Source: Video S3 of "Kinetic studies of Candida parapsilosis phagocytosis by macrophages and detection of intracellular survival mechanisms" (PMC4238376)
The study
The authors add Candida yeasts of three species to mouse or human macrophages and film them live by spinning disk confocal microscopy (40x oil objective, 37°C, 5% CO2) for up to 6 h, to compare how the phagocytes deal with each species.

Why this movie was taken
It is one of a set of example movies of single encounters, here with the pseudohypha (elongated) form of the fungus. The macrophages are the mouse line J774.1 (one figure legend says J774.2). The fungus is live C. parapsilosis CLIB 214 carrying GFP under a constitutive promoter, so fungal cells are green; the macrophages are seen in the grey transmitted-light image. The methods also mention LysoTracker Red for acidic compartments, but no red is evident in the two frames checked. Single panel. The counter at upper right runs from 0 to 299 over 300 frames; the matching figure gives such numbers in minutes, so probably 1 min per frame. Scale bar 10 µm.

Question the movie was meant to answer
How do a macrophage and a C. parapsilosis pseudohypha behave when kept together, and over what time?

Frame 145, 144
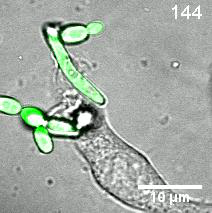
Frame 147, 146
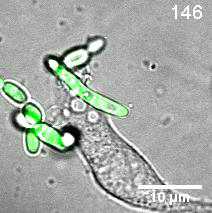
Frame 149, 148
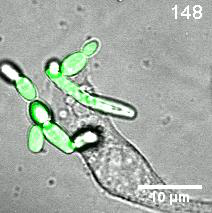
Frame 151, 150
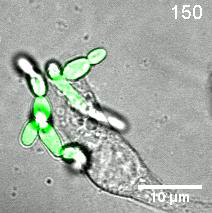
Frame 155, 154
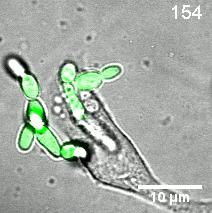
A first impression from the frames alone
Side-on capture is converted to tip-first uptake, then the daughters are folded alongside the mother. Seen: membrane first grips the roughly 16 µm mother along its flanks. The macrophage then rotates it until the bud-free tip lies inside the cell outline (about clocks 144-153). The daughters swing inward last and form a compact bundle about 8 µm long in focus (156-160). Known: elongated particles are taken up more easily end-on, and macrophages can fold C. albicans hyphae with actomyosin force. Inference: this cell solves a difficult target in steps (drag, turn, insert, pack), and the hinges are bud necks while the mother's shaft stays essentially straight. That differs from folding a hypha at its septa.

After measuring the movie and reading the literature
Yeast branch comes apart during swallowing
In this one filmed encounter a mouse macrophage seems to wrap the side of a branched, elongated Candida cell, brings its free end in afterwards and packs the side branch alongside it; the joint between mother and branch comes apart within minutes, by a cause the movie cannot show.

No test of cause was possible here: the movie has no membrane, actin or septum marker and shows a single encounter. What follows is what one encounter shows, with one partial repeat.

The macrophage meets a branched pseudohypha whose mother cell is about 14.5 µm long. Ruffles first lie along its flank at frames 144-147. The mother then turns in the image from 56° to 26° and back to 53° over about ten frames at nearly constant length. Its free tip first sticks out beyond the right edge of the macrophage and lies within the outline only from about frame 154.

This is not clearly tip-first entry. The bud-side part loses its refractile outline first, by frame 149, while the free part is still sharply outlined and outside. The loss is uneven from frame to frame and depends on focus, so the order of closure (bud side and middle, then tip) is inferred.

The packing step also differs from the first reading. A third cell has been growing out of plane at the mother's bud-end since about frame 118 and makes the top of the ring at frame 160. The lateral daughter does not stay hinged: its attached pole lies 1.2-1.5 µm from the mother's tip up to frame 154, 6.6 µm at frame 161 and 8-11 µm later, when both cells are in focus. The joint has parted. A GFP profile across the neck could not show this, because the colour channel is compressed.

Does uptake cause the parting? For: in Video4 a joined pair also separates after uptake, and a free chain here stays joined in 31 of 31 frames. Against: of four scorable engulfed necks, two parted and two held; the Video4 pair first splits at frame 71 but touches again until about frame 101; the daughter was mature and may have been ready to separate. I put help from the macrophage at about 40%, no better than natural separation.

The paper shows stills of this encounter in Fig. 9B and reports no effect of length or orientation with Fig. 7; I found nothing on entry order or parting. The nearest known result is that macrophages fold, and sometimes break, C. albicans filaments at septa (PMC8053999). Side-on uptake of hyphae is also known (PMC3305454). What is left is a modest new case: a C. parapsilosis branch parting at its bud neck around the time it is swallowed.

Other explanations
(a) Reader's account: tip-first insertion with bud necks as hinges. For: the tip ends deep in the cell and the shaft stays straight. Against: the tip enters the outline last of the shaft and the daughter's pole moves up to 10 µm. About 10% as a whole. Hinging may hold for the third cell, and the daughter did change angle before parting.

(b) Natural separation of a mature daughter that happens to fall at uptake. For: a daughter with its own bud; Video4's loose timing; 2 engulfed necks held. Against: coincidence with closure here; the free chain held in 31 of 31 frames, though that is only about 30 min of one chain. About 45% as the cause of parting, as likely as help by the macrophage.

(c) Projection or focus artefact. For: focus jumps at 142 and 156, free part out of plane at 150-158, GFP-only view at 157-158 not showing a gap. Against: at 206-250 mother and daughter are in focus together with an offset of 8.6-10.7 µm. About 10% for the parting; about 30% for the order of closure, which needs 3D imaging.

(d) The mother folded at a septum. Against: it is straight and about 14.5 µm long again at frame 206 (measured from its landmarks); the apparent fold is the third cell. About 5%.

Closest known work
NEAREST: PMC8053999 (Bain 2021; passages opened). Macrophages fold C. albicans hyphae and tup1 pseudohyphal filaments, often at septal junctions, with fractured walls at folds and 'in some cases, breakage of fixed hyphae'. Same: macrophages bend or break fungal filaments at cell junctions. Left as new: a live C. parapsilosis side branch parting from its mother at the bud neck around the time of closure, with no fold of the mother.

PMC3305454 (Lewis 2012; passages opened): J774.1 engulf C. albicans end-on, side-on or at an angle, end-on contact faster (5.5 vs 9.5 min). Same: side-on uptake of elongated Candida. Differs: contact angle scored; turning or parting not in the passages read.

PMC10581180 and PMC11482207: seen only as search openings, not opened; hyphal folding and swelling in C. albicans.

PMC4238376: the source paper, above.

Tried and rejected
GFP valley at the neck as a parting test: came out undecided. Video4 as a sharply timed repeat: weakened, since the pair touches again in 16 of 30 frames before parting for good. Free-chain control: run on one chain, 31 of 31 frames joined; the same test can show separation (Video4) but not a broken neck with touching cells. Mother folding at its top: rejected after tracing the third cell to frame 118. Video7 as a third parting: rejected, its daughter cannot be followed. Nine literature searches gave no report of bud-neck parting during uptake in the titles and openings seen.

